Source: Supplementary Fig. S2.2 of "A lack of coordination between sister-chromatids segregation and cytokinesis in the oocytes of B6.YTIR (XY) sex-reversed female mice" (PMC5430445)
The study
B6.Y-TIR mice with X and Y chromosomes can develop ovaries instead of testes. The authors compare mature (metaphase II) oocytes from these XY females with those from XX littermates, looking at the second meiotic division after artificial activation without sperm.

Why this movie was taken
It is one of five time-lapse examples (S2.1 to S2.5) of single oocytes after activation with 10 mM strontium chloride in calcium-free M16 medium. By the numbering it matches the second example in the paper's Figure 5A, an oocyte from an XY female. Whether it matured in the animal or in culture is not stated. Oocytes that had already extruded a first polar body were chosen. Filming was on an inverted microscope at 37 °C with 5% CO2; the image is grey transmitted light, with no fluorescent marker in the frames shown. Single panel; no clock or scale bar visible; frame interval not given.

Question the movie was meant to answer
How do the oocyte, its polar body and its interior change, if at all, after activation?

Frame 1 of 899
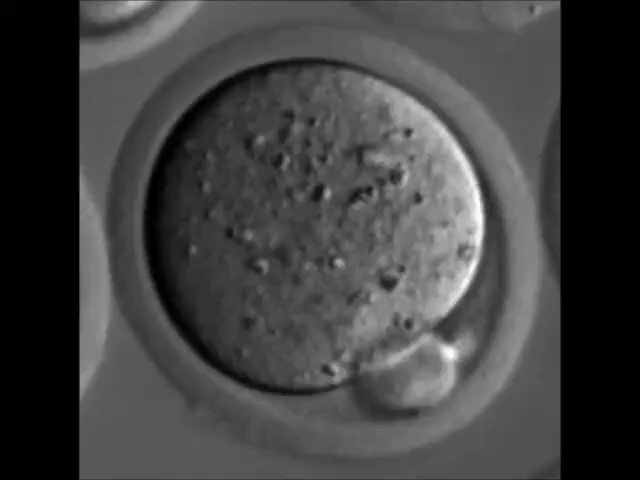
This is a mouse egg, paused at metaphase of its second meiotic division and enclosed by the zona pellucida, the thick glycoprotein coat around it. The first polar body, in the perivitelline space between egg and coat, shows that meiosis I divided the cell very unequally. In mouse eggs generally, Emi2 holds the arrest by inhibiting the APC/C, which keeps cyclin B–CDK1 active and sister chromatids joined. Sperm normally release it with repeated calcium rises; strontium enters the egg and triggers similar oscillations through IP3 receptors. CaMKII then promotes Emi2 destruction, so chromatids can separate, a second polar body can form and a pronucleus can follow. The experiment asks whether an XY egg, given this signal, can carry out that sequence.

For now the egg looks intact and undivided: its surface is smooth and round, its organelles and inclusions are scattered through the cytoplasm, and neither a second polar body nor a pronucleus is evident. The first polar body is pressed against the egg, with a small bleb or fragment beside it. A smoother, granule-poor patch of cytoplasm next to it is probably the spindle region, though without a chromosome or tubulin label neither the spindle nor the metaphase arrest can be confirmed.

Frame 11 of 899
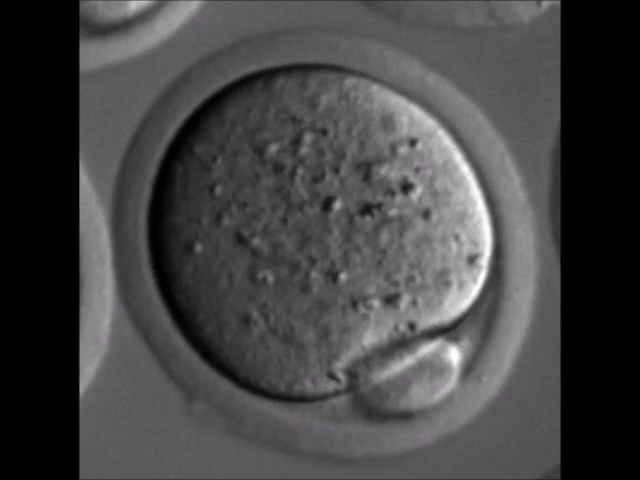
The egg's cortex beside the first polar body has changed shape: the surface there has flattened, even slightly concave, and the egg now bulges beyond one end of the flat stretch. A dark gap has opened along what was a close contact, and the polar body's egg-facing side has lost its peak and become straighter. The inclusions have moved at the same time, toward this cortex and somewhat farther than the egg itself, so its contents are streaming or the egg has rolled a little. The change falls between two successive exposures, each held for many frames, so its speed is not resolved.

The smoother cytoplasm suspected of holding the spindle still lies under this flattened cortex. In other activated mouse eggs, the cortex between the separating chromatid sets furrows inward early in anaphase II as actomyosin is remodelled (PMC8448345), so this is probably an early response to strontium. Loosened adhesion or the roll could contribute to the gap. No second polar body or closing furrow is visible, so chromatid separation cannot be claimed.

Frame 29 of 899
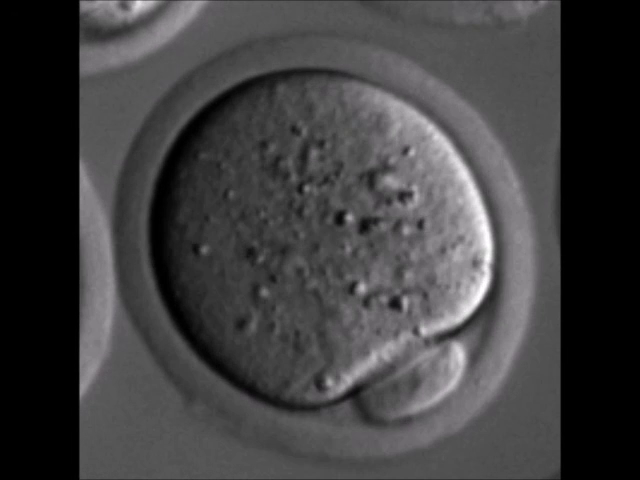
The egg keeps its cortex flattened beside the first polar body, so this shape change lasts, and it now looks less like simple loss of contact. The flat surface has become a straight, finely ragged edge between two rounded shoulders, and the dark strip beyond it has lightened until only a thin line sets it off from the polar body. Anaphase II cortical remodelling could do this: in other activated mouse eggs, actomyosin contracts around the spindle while the membrane over one chromatid set bulges outward. The grey wedge could be the start of such a bulge, but the first polar body overlapping the egg at a new tilt or focus would look much the same.

Several central inclusions have shifted toward this cortex, more than the small displacement of the whole egg. Cytoplasmic streaming is possible, though slight rotation could contribute. No closed furrow, separate second polar body or pronucleus is visible, so meiotic exit remains unproven.

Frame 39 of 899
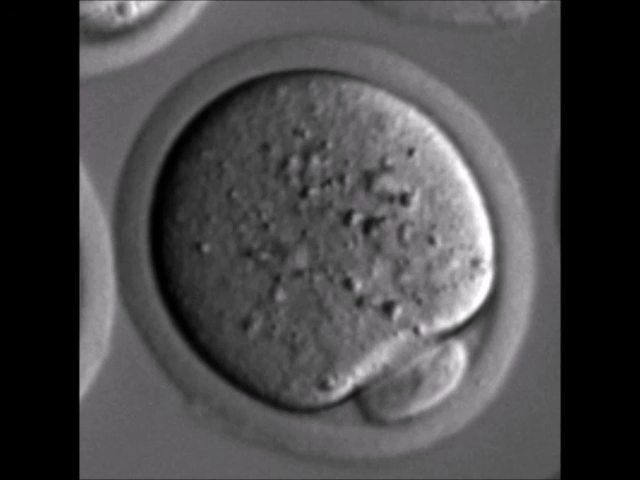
The egg's cytoplasm is on the move while its cortex beside the first polar body mostly holds its new shape. Inclusions near the egg's centre drift one way, whereas two larger ones nearer the flattened surface shift roughly the opposite way, and those at its two shoulders barely move. One rigid rotation would not produce this pattern, so internal flow now looks more likely than the rotation I allowed for earlier, though inclusions at different depths complicate the tracking. In other mouse eggs, actin-driven streaming is common before activation, and after it calcium rises bring bursts of actomyosin-driven cytoplasmic movement. Either could act here; calcium was not imaged.

The ragged edge is a little broader and smoother, and the dark strip beyond it has faded further, leaving a grey wedge against the polar body. That fits a slowly bulging membrane over the spindle, but overlap with the polar body still explains it equally well. No closing furrow or second polar body is visible.

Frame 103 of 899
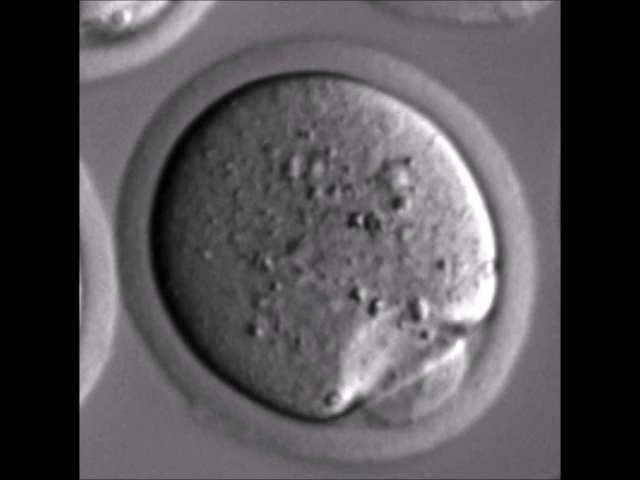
The egg now appears to be pushing out a lobe of its own cytoplasm beside the first polar body, probably the start of second polar body formation. The wedge between them widens gradually, then more clearly late in the interval. As it grows, the polar body becomes thinner and is flattened along a straight boundary, as though pressed toward the zona; its outer rim also fades steadily to less than half its earlier contrast, so it is losing volume or beginning to degenerate. Simple overlap, which I had rated equally likely, now fits less well, though tilt may still contribute. Small inclusions near the lobe's base suggest that it is continuous with the egg.

A notch deepens at one shoulder, while the other changes less. In other mouse eggs activated with strontium, the anaphase II midzone first induces a furrow on one side only, which together with the protruding cortex helps rotate the spindle (PMC3179692); this lopsided notch may reflect that. Inclusions deeper in the egg move less after the early part of the interval, so the early streaming has died down. The lobe has not clearly separated, and chromatid segregation remains unseen.

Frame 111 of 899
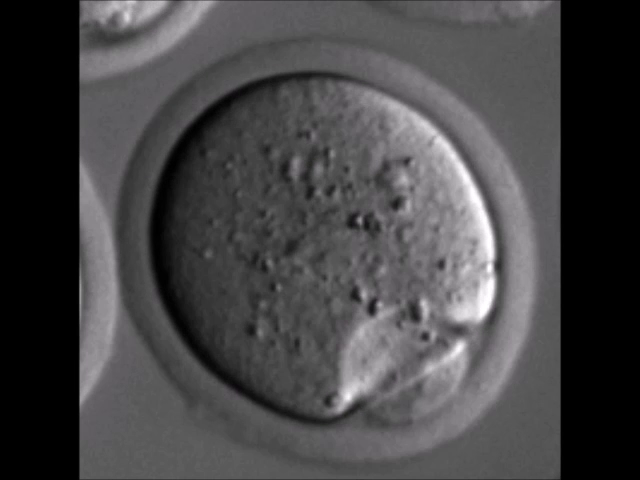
The egg is holding its lobe beside the first polar body while the boundary between lobe and egg becomes better defined, perhaps as the cortex remodels around the lobe's base. On the side away from the notch, the inner edge now forms a smoother, rounder curve that can be followed farther toward the dark inclusions. An ingressing furrow or a membrane fold would do this, though a small tilt could also sharpen the edge.

The notch at the opposite shoulder has not clearly deepened, and small inclusions still lie between it and the curved edge, so the lobe probably remains joined to the egg. Deeper inclusions barely move, by well under one per cent of the egg's diameter, so any remodelling is mostly local. The first polar body keeps its thin, pressed shape. Second polar body formation remains likely but incomplete, with chromatid segregation unseen.

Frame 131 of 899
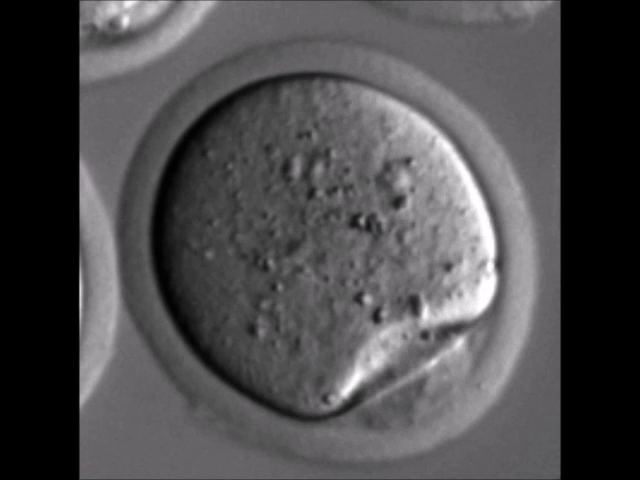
The egg has remodelled the boundary with its lobe, which is now flatter and more fully outlined, and the first polar body loses its outline at the same time. Between the last two exposures the rounded inner edge moves outward toward the first polar body, while the notch at the opposite shoulder opens into a long dark crease. The two edges now almost meet near the inclusions, where cytoplasm had seemed to join lobe and egg. A furrow closing from both sides would do this, leaving a second polar body squeezed between egg and first polar body.

The lobe has become thinner, however, so part of it may have been drawn back. In other activated mouse eggs the cortex protrudes over both chromatid sets, and the protrusion over the set kept in the egg collapses late in spindle rotation (PMC8448345); that would be normal, whereas failure of the whole furrow would not. The first polar body's rim, already fading, can no longer be followed, and a dim patch remains. Deeper inclusions barely move, so the cell is probably degenerating rather than tilting from view, and loss of its resistance could help reshape the lobe. Separation and chromatid segregation remain unproven.

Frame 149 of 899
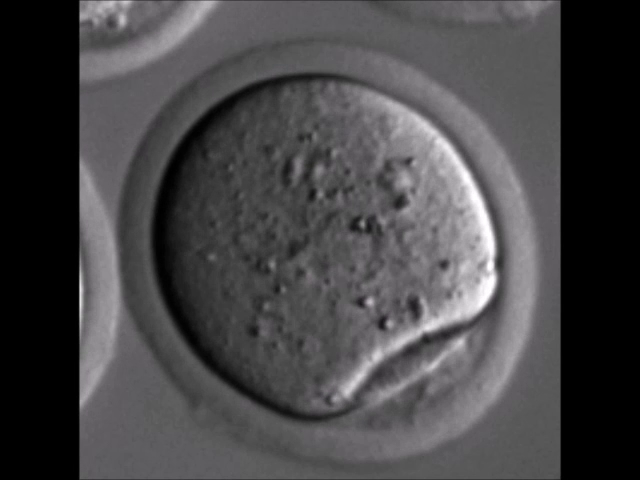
The egg now has an unbroken cortex facing its lobe, so the furrow has probably closed across the plane in view, leaving a second polar body squeezed between egg and first polar body. The curved edge and the opposite crease have joined into one smooth line from shoulder to shoulder, and the small inclusions that seemed to bridge egg and lobe can no longer be seen there. Most of this happens early in the interval; afterwards the line only straightens slightly. The thin lens beyond it is shaded with the same relief as the egg, as expected for a cell-like body rather than a fluid gap.

The first polar body is now only a dim, uneven patch between lens and zona, as expected if it is degenerating. The lens keeps its own sharp outer line while this happens, so that line probably belongs to the second polar body rather than the first. The lobe has not regrown, so part of its cytoplasm may have been drawn back as the furrow closed. Inclusions move slightly toward the new cortex, consistent with local flow. Complete regression now looks less likely, but a cytoplasmic bridge could persist out of focus. Chromatid separation remains unseen, and no pronucleus is evident.

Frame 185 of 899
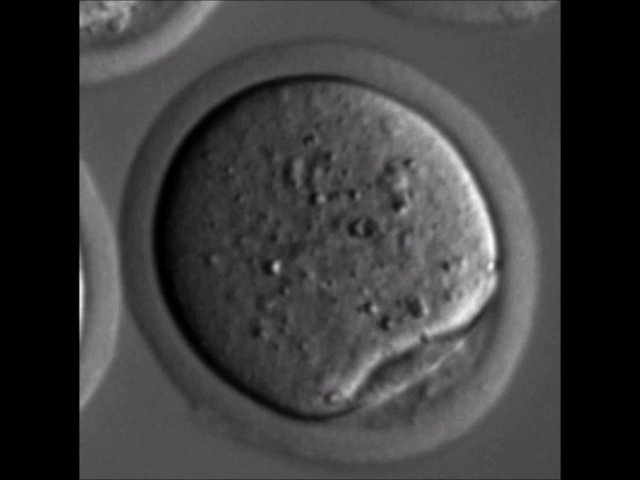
The egg keeps the boundary it built against the lens-shaped body, as expected if cytokinesis has finished or nearly finished. The cortex stays continuous from shoulder to shoulder, and the lens between it and the first polar body neither shrinks away nor regrows. This persistence makes early furrow regression less likely and favours a retained second polar body, though a narrow bridge outside this plane remains possible.

A small dark bead becomes clearer on the boundary near where the curved edge and the opposite crease met, and it stays there. In other mouse eggs, the furrow closes around the spindle midzone and leaves a midbody linking egg and polar body, so the bead could mark that site; without a tubulin label, a membrane fold or granule is equally possible.

Most inclusions hold their positions, so bulk cytoplasmic flow appears weak; a few sharpen or emerge, probably through small changes in depth or focus. No pronucleus is evident, and chromatid segregation remains unseen.

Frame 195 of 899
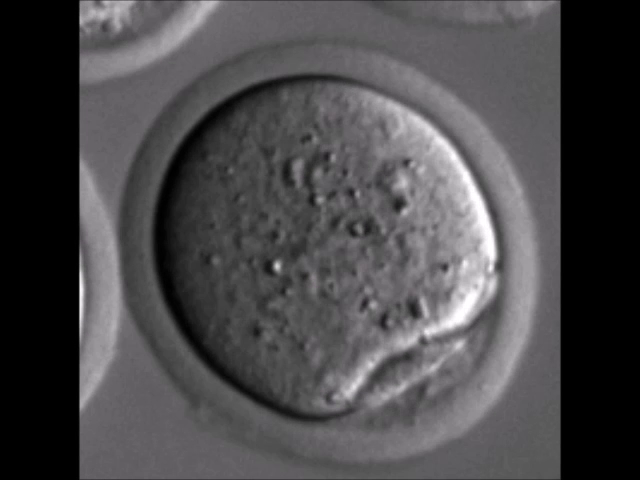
The egg's cortex is still remodelling at the shoulder with the nick, so the boundary may not be as settled as it looked. Just beyond the nick, the cortex now curves inside the old outline, leaving a thin, pale crescent between egg and zona that runs toward the lens-shaped body. The crescent could be a rim of the second polar body, in which case the nick marks one end of the cleavage plane and separation extends farther around the egg than I described. A membrane fold or small blister left by local cortical contraction is also possible, as is an edge revealed by slight tilt or focus change.

The lens and the bead on its boundary persist, which still favours a retained second polar body but does not establish a midbody. The dark strip beside the lens looks thinner, though the whole image has brightened. Deeper inclusions barely move, so the change is local, and no pronucleus is evident.

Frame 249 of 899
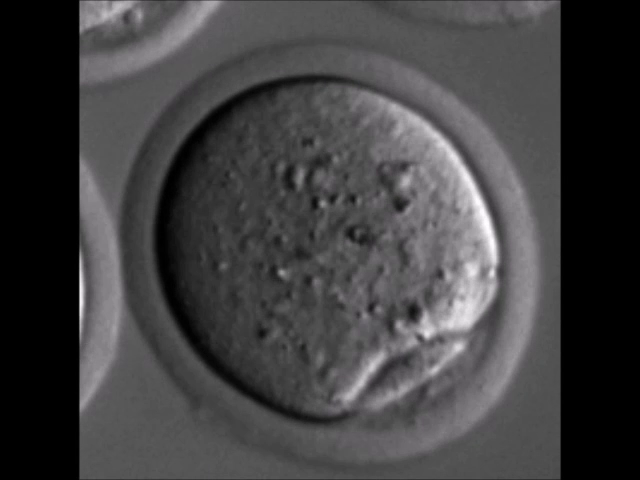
The egg's cortex is relaxing at the nicked shoulder, where the pale crescent is gradually lost. Its sharp inner edge softens into a broad, finely granular zone that reaches the outer contour and looks continuous with the egg's cytoplasm. This weakens my suggestion that the crescent was a rim of the second polar body; a shallow fold or blister smoothing out as local tension falls now fits better, though a slow focus change could also blur the edge. The nick itself remains.

The lens-shaped body keeps its size and place against the first polar body, so a retained second polar body is still the best reading. The egg's edge near the bead is fainter by the end, however, so complete separation there is not secure. Inclusions drift slightly toward the lens, a little more than the egg outline moves, which suggests weak flow or a small tilt. No pronucleus is evident, and chromatid segregation remains unseen.

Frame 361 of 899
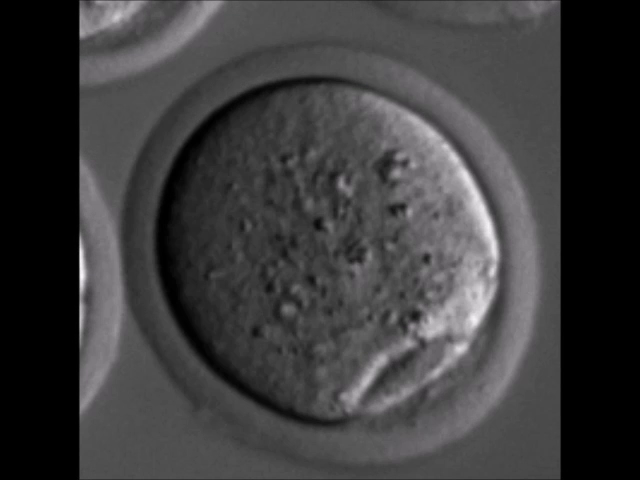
The egg keeps its new boundary while its interior slowly rearranges, as if cortical remodelling has largely ended and the cytoplasm is reorganising. The lens-shaped body neither regresses nor grows, which further supports a retained second polar body. The crease between it and the nicked shoulder is less distinct by the end, however, so a cytoplasmic connection there remains possible.

The central inclusions drift toward the lens, more noticeably in the second half, while one near the nicked shoulder moves inward and a row of granules nearby disperses. Because these movements differ while the egg's outline and lens stay put, slow internal flow fits better than rotation; I called bulk flow weak earlier, but it continues and adds up. In other mouse eggs, actin and microtubules rearrange the cytoplasm as interphase approaches, and could do so here.

Small, pale round bodies become visible, probably vesicles or vacuoles entering focus. They seem too small for a mature pronucleus, so entry into interphase remains undemonstrated.

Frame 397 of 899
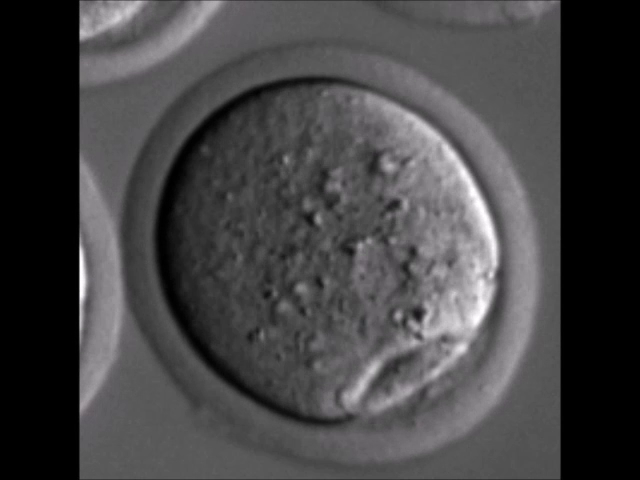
The egg may be starting to assemble a pronucleus, but the evidence is a single brief appearance. A smooth, rounded, granule-poor area emerges between the central inclusions and the lens-shaped body. The region was already fairly smooth, but its outline becomes distinct only in the last exposure, with small inclusions along its upper margin and the side facing the nicked shoulder. In activated mouse eggs, falling CDK1 and later MAPK activity let a nuclear envelope form around the retained chromatids; chromatin then decondenses and nuclear import enlarges the compartment, excluding organelles. The area spans roughly one-seventh of the egg's diameter, plausible for a young pronucleus.

No nucleolus-like body lies inside it, and there is no DNA label, so a gap between passing granules or a vacuole fits as well until the outline is seen to last. The drift of the central inclusions toward the lens has stopped or slightly reversed, so the cytoplasm is rearranging rather than streaming steadily. The lens keeps its shape, consistent with a retained second polar body, although chromatid segregation is still unseen.

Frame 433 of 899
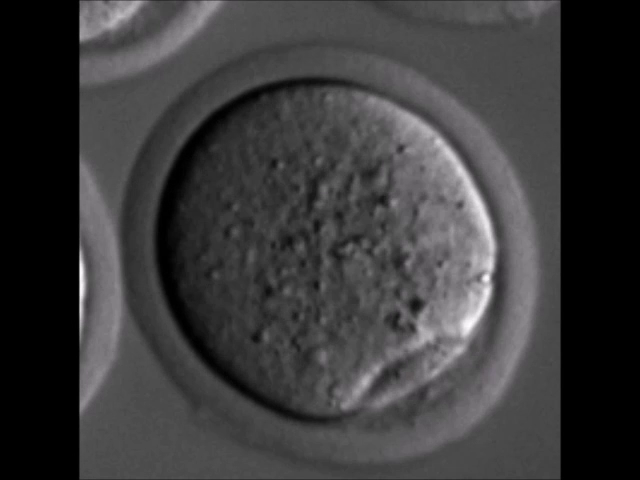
The egg has not built a pronucleus that can be followed. The smooth area loses its outline early in the interval, and only a vague pale patch returns near the same place later. A growing nucleus should persist and exclude granules more clearly, so a passing gap between inclusions now fits better, although a small nucleus could have slipped out of the plane.

The cytoplasm may instead be sorting into zones. Granules remain in a broad central field while the cytoplasm beneath the cortex around the nicked shoulder looks smoother, with a clearer border by the end. In other activated mouse eggs, organelles gather inward on cytoskeletal tracks as interphase approaches. The inclusions shuffle without a common direction, and many change clarity as they do, as expected if they move in depth; the zona and a neighbouring egg look unchanged, so little of this need be refocusing. The lens-shaped body stays in place, still favouring a retained second polar body, with chromatid segregation unseen.

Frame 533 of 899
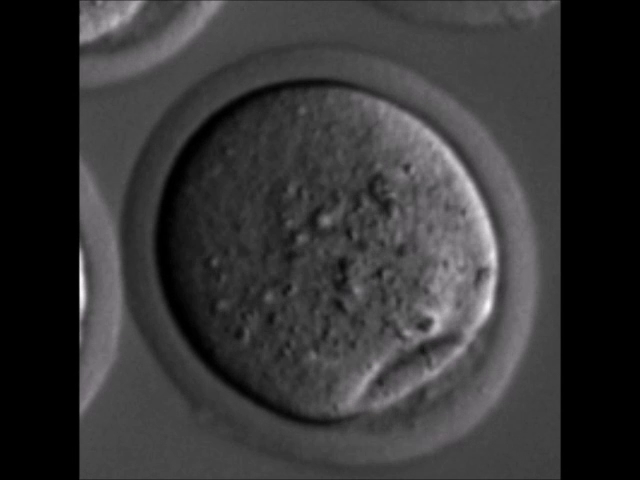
The egg's contents shift abruptly toward the lens-shaped body early in this interval, and the cortex at the nicked shoulder separates from the outer contour at the same moment. Central inclusions move by several per cent of the egg's diameter and change appearance, far more than its outline, so the egg has probably rolled slightly inside the zona or had a burst of internal flow. As this happens the inner edge curves away from the outer contour, opening a strip that runs from the lens to the nick. The strip then narrows and blurs until mainly a crease beside the lens and the nick remain.

Because it recurs between the same endpoints, a fixed structure, such as a rim of the second polar body wrapping round this shoulder, is more plausible than I judged at frame 249: a small roll would bring it into view and hide it again. A contraction–relaxation cycle also fits, since calcium rises drive actomyosin contractions in other activated mouse eggs.

The lens persists, still favouring a retained second polar body. The smooth zone under this shoulder loses its sharp border and fine granules become visible in it, weakening the cytoplasmic sorting I suggested. No persistent pronucleus appears, and chromatid segregation remains unseen.

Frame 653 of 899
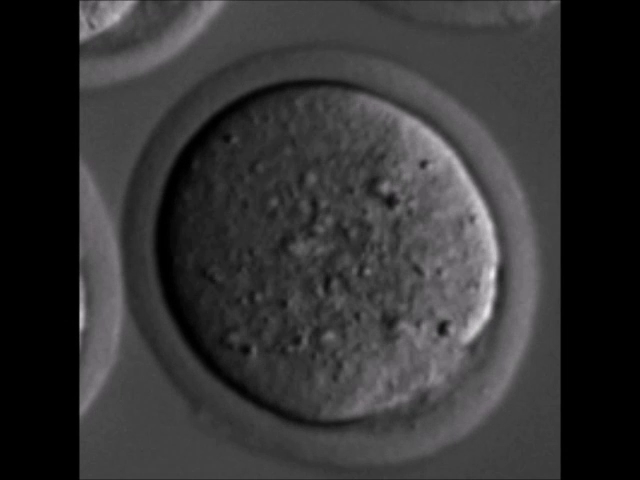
The egg's lens-shaped body, its presumed second polar body, drops out of view near the end, and a roll of the egg explains this at least as well as reabsorption. For most of the interval the lens stays in place, narrowing gradually while its dark crease remains sharp; then the crease fades and the inner boundary disappears within two or three exposures. Granular cytoplasm now extends into its former place. Over the same few exposures the central inclusions drift away from this side and are reshuffled more than usual, whereas the zona and a neighbouring egg look unchanged. A small roll that carries the lens behind or in front of the egg would do this, though an internal flow would move them too.

In other mouse eggs, an incompletely sealed polar body can be reabsorbed through a remaining bridge when furrow or midbody support fails. If that happened here, the egg would regain any chromatids the body held. Slow fusion would be expected to widen a gap in the boundary, but the whole line goes almost together. The shoulder's inner edge smooths away, while a new small indentation forms on the outer cortex. No pronucleus can be identified.

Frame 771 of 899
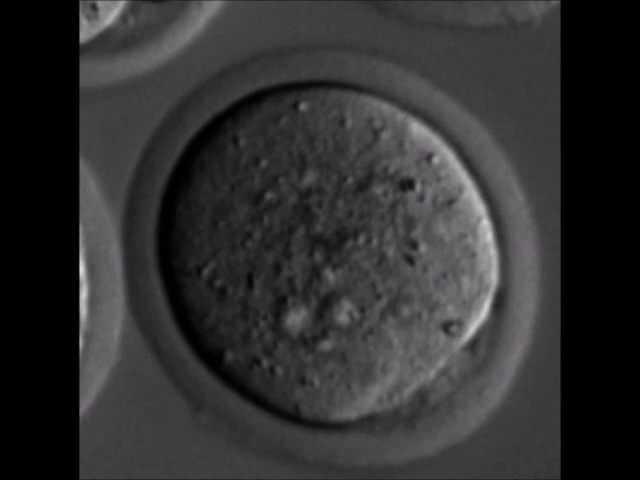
The egg's presumed second polar body had probably only been hidden: a diagonal boundary and a smooth band beside the first polar body's remnant return soon after the last note, which a roll back explains and reabsorption does not. The band is fainter than the earlier lens and has lost its dark crease, so it is seen less edge-on or has flattened. It remains through most of the interval. Then its inner border fades as the egg's outer edge forms a straighter line, again while central inclusions shift away from this side. Late fusion or another roll could cause this, so separation remains uncertain.

Two pale round bodies gradually become distinct in the cytoplasm above this band and stay as a pair, although individual inclusions around them shift. Each is less than a tenth of the egg's diameter and shaded in the same direction as the egg itself, so they need not be fluid-filled vacuoles; dense bodies, including nucleolus-like ones, shade this way too. No clear envelope or granule-free halo surrounds them, which would be expected of nucleoli inside a pronucleus. A faint, granule-poor oval near the band at the end could be a pronucleus, but could equally be the polar body seen through overlap. Interphase entry and chromatid segregation remain undemonstrated.

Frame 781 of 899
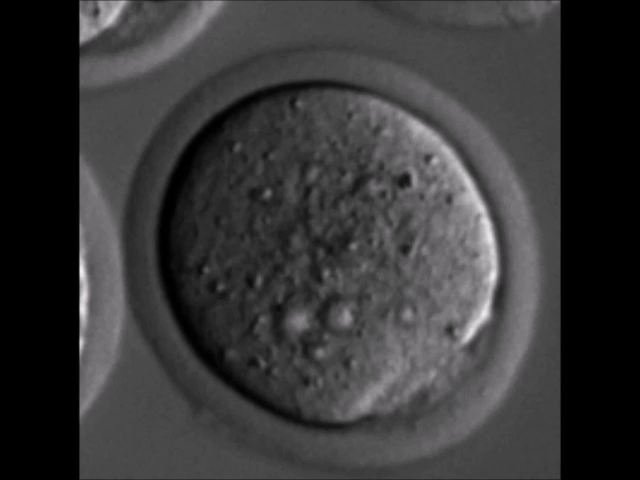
The egg again shows an inner border facing the smooth band beside the first polar body's remnant, so the late fusion I allowed for last time now looks less likely. Between one exposure and the next, this border becomes distinct at the shoulder away from the nick, while the straight outer edge fades between the shoulders. At the nicked shoulder, the cortex becomes more angular and ends in a sharp lip. Local cortical contraction could shape that corner. Central inclusions have moved slightly back toward the band, however, the reverse of the shift seen when it faded, so a small roll of the egg probably explains much of this. Between the two edges, the boundary is still not continuous, leaving polar body separation open.

The paired pale bodies persist and look rounder, and a third, smaller one sharpens from a faint spot nearby. Several such bodies of unequal size are not a simple pair of pronuclei; vesicles, lipid-like droplets or nucleolus-like bodies all remain possible. The faint oval I mentioned last time has not become a bounded nucleus, so interphase entry remains undemonstrated and chromatid segregation unseen.

